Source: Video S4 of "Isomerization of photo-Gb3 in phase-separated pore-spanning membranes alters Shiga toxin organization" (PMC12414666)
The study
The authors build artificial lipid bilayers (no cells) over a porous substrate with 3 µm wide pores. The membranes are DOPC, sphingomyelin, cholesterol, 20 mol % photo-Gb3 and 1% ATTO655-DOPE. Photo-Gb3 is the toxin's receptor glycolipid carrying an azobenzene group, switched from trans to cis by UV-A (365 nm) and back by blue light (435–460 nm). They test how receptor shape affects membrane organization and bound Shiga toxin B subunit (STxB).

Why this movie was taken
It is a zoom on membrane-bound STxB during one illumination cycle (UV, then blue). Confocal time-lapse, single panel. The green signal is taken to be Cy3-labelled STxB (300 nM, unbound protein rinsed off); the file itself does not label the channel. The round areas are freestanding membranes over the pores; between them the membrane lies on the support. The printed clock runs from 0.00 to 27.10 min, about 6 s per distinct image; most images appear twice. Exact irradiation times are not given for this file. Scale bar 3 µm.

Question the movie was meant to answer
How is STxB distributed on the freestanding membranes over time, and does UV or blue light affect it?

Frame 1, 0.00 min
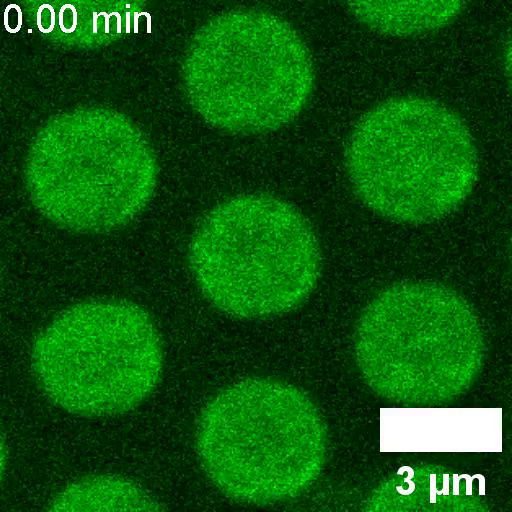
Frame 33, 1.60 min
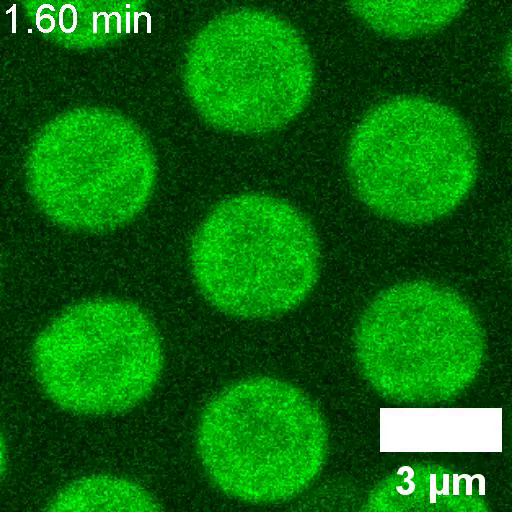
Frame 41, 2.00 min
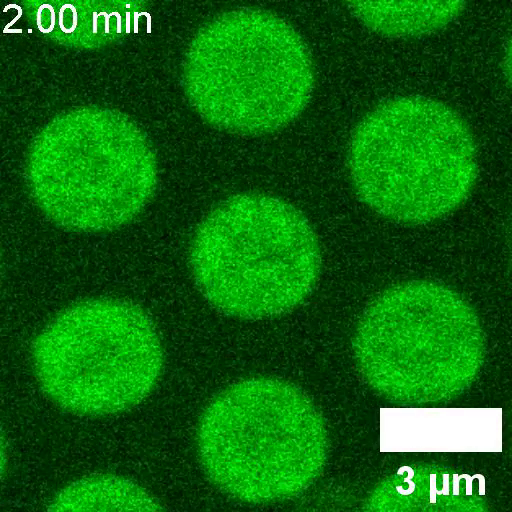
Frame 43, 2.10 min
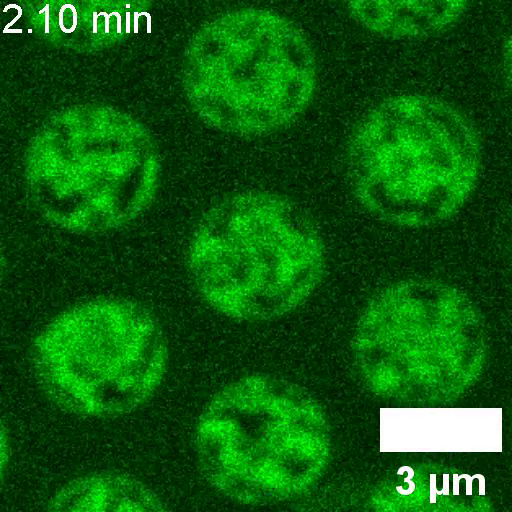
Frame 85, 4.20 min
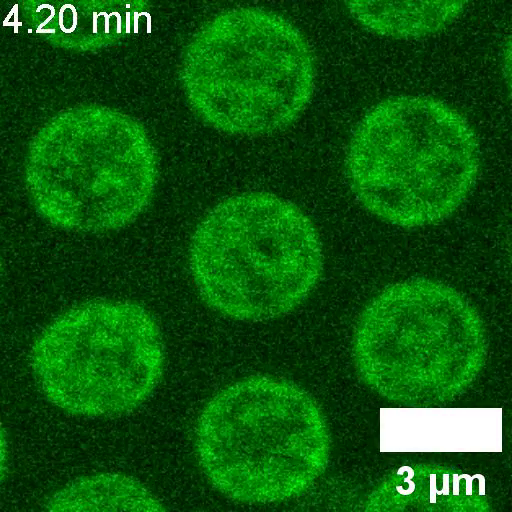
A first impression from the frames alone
STxB overshoots after UV: strong breakup, fast partial remixing, then a weaker lasting mottle. Seen: STxB is nearly even at 2.00 min and strongly broken up at 2.10 min. It is clearly smoother by 2.30-3.05 min but never returns to even. The notes put loss of more than half of the added contrast within about 20 s. Known: simple coarsening of fluid domains gives fewer, larger patches, yet here the largest patches mostly fade. Inference: two processes may be separable, a fast jump in membrane area or tension as the receptor tail bends, then slower lipid and pentamer reorganization into a different, weakly demixed state. A system going straight from one phase state to another should not overshoot. Imaging light returning some receptors to trans, or passing out-of-focus buckling, are alternatives.

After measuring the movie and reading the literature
Toxin patches flare, partly fade, then return
In one recording, ultraviolet light that should bend the receptor lipid broke the evenly bound toxin subunit into strong patches, which faded partly in most membranes over one to two minutes and then slowly became more pronounced again.

What cannot be tested comes first. The paper has one STxB recording, because Video S4 is a crop of Video S3. There is no z-stack, no run without 488 nm scanning and no tension readout. The pattern is seen; its cause is inferred.

Seen: bound toxin subunit is even until the UV marker and patchy in that same frame. Noise-corrected contrast goes from zero to 0.34, then to about 0.21 at 3-4 min. A clear overshoot occurs in 3 of 4 membranes measurable at frame 42; the fourth stays near its peak. The first reader's 'more than half within 20 s' holds for no whole membrane, only for 3 of 4 centres, while a depleted ring lingers near the rim. The later mottle is not steadily weak: relative contrast rises again before blue in 6 of 6, although it passes the original peak in only 1 of 4.

Video S3 adds a lipid dye for disordered phase. At UV it enters 13 of 16 freestanding membranes and by frame 70 the excess is gone in all, while supported membrane is unchanged and toxin signal drops by a fifth. The mean dye level without photo-Gb3 stays flat; with photo-Gb3 but no toxin it rises less and later, in 12 of 16 pores by frame 46. The overshoot thus coincides with a transient disordered-lipid episode, whose lake counts the authors already plot as a spike and decay.

If toxin were merely shut out of dye-bright lakes, the two signals should oppose each other. They agree: r 0.73-0.83 in 3 of 3 flat pores, with a slope about twice the later one. Toxin may ride with disordered lipid, as it does statically with a dioleoyl-backbone Gb3, or dark patches may be out of focus. Some bleed-through is present, and in the bent pore the slope barely changes.

The reader's two-process idea is only partly supported. Mean dye excess vanishes while toxin patchiness regrows, but the late patches still correlate with the dye, dye variation also creeps up, and fits do not demand two time constants. A tension overshoot is neither required nor excluded. Back-switching by imaging light may contribute to the fading but does not explain regrowth.

The source says toxin fluctuations appear and persist and shows frames in which the drop is visible, without plotting it. UV-made disordered domains in free bilayers are known. What is left as new is the toxin's dip and regrowth and its early match with the lipid dye: real, in one recording, mechanism undecided.

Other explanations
1. Imaging light returns receptors to trans (0.35 as contributor). For: 488 nm laser listed for calcein; calcein signal fades 84 to 53 between UV and blue, consistent with scanning throughout. That 488 nm switches this lipid is general azobenzene knowledge, untested. Against as whole story: STxB contrast regrows under the same imaging in 6 of 6 and rises after blue in 5 of 6.
2. Area or tension jump, buckling out of focus (about 0.2). For: both dyes are dim in the same patches; azo-PC area gain takes about 1 s. Against: mean lipid dye rises by half while STxB falls; outer STxB edge stays near the same radius; authors cite mN/m tension. Not excludable without axial data; calcein gave no height information.
3. Cy3 bleed-through: can explain weak pre-UV and late correlation, perhaps all of the late one; not the early dye gain with falling STxB in 3 of 3.
4. Simple coarsening: does not predict falling contrast.
5. UV bleaching or loss of STxB: fits the lasting drop of about 20%, not the patches.
6. Noise or video processing: pre-UV contrast is zero with the same measure.

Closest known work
Nearest: PMC12414666 (opened, the source). Same recording; the lake-count spike and decay is plotted. Left as new: the STxB contrast itself dips and regrows, and STxB-bright and dye-bright patches coincide right after UV.
PMC7115998 (opened): 365 nm on PhoDAG-1 makes bright disordered domains in freestanding bilayers. Same: photolipid demixing. Differs: no toxin; no overshoot in the passages read.
PMC10625111 (opened): azo-PC vesicles reach maximal deformation within about 1 s of UV. Supports a fast mechanical rival; homogeneous, no protein.
PMC7297801 (opened): STxB prefers ordered phase with most Gb3 but disordered phase with a dioleoyl-backbone Gb3. Static precedent, no switching.
PMC6899692 (not opened, search text only): Gb3 tails and phase distribution.

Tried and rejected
S3 merged green for correlations: colours mix through gamma and codec (baseline r 0.42); replaced with S4 green against S3 red. Raw CV: noise-inflated as signal dims; replaced. Membrane overlapping the scale bar excluded. Two time constants: fits undecided. Expected toxin/dye anticorrelation: found the opposite. Calcein as height proxy: r -0.22 to 0.18 at frame 42, up to 0.39 at frame 44, uninformative. S1 pore counts are not used: its dye level is so low (0.013) that 16 of 20 cross the threshold at frame 2; only its flat mean (0.013 to 0.014) is used.

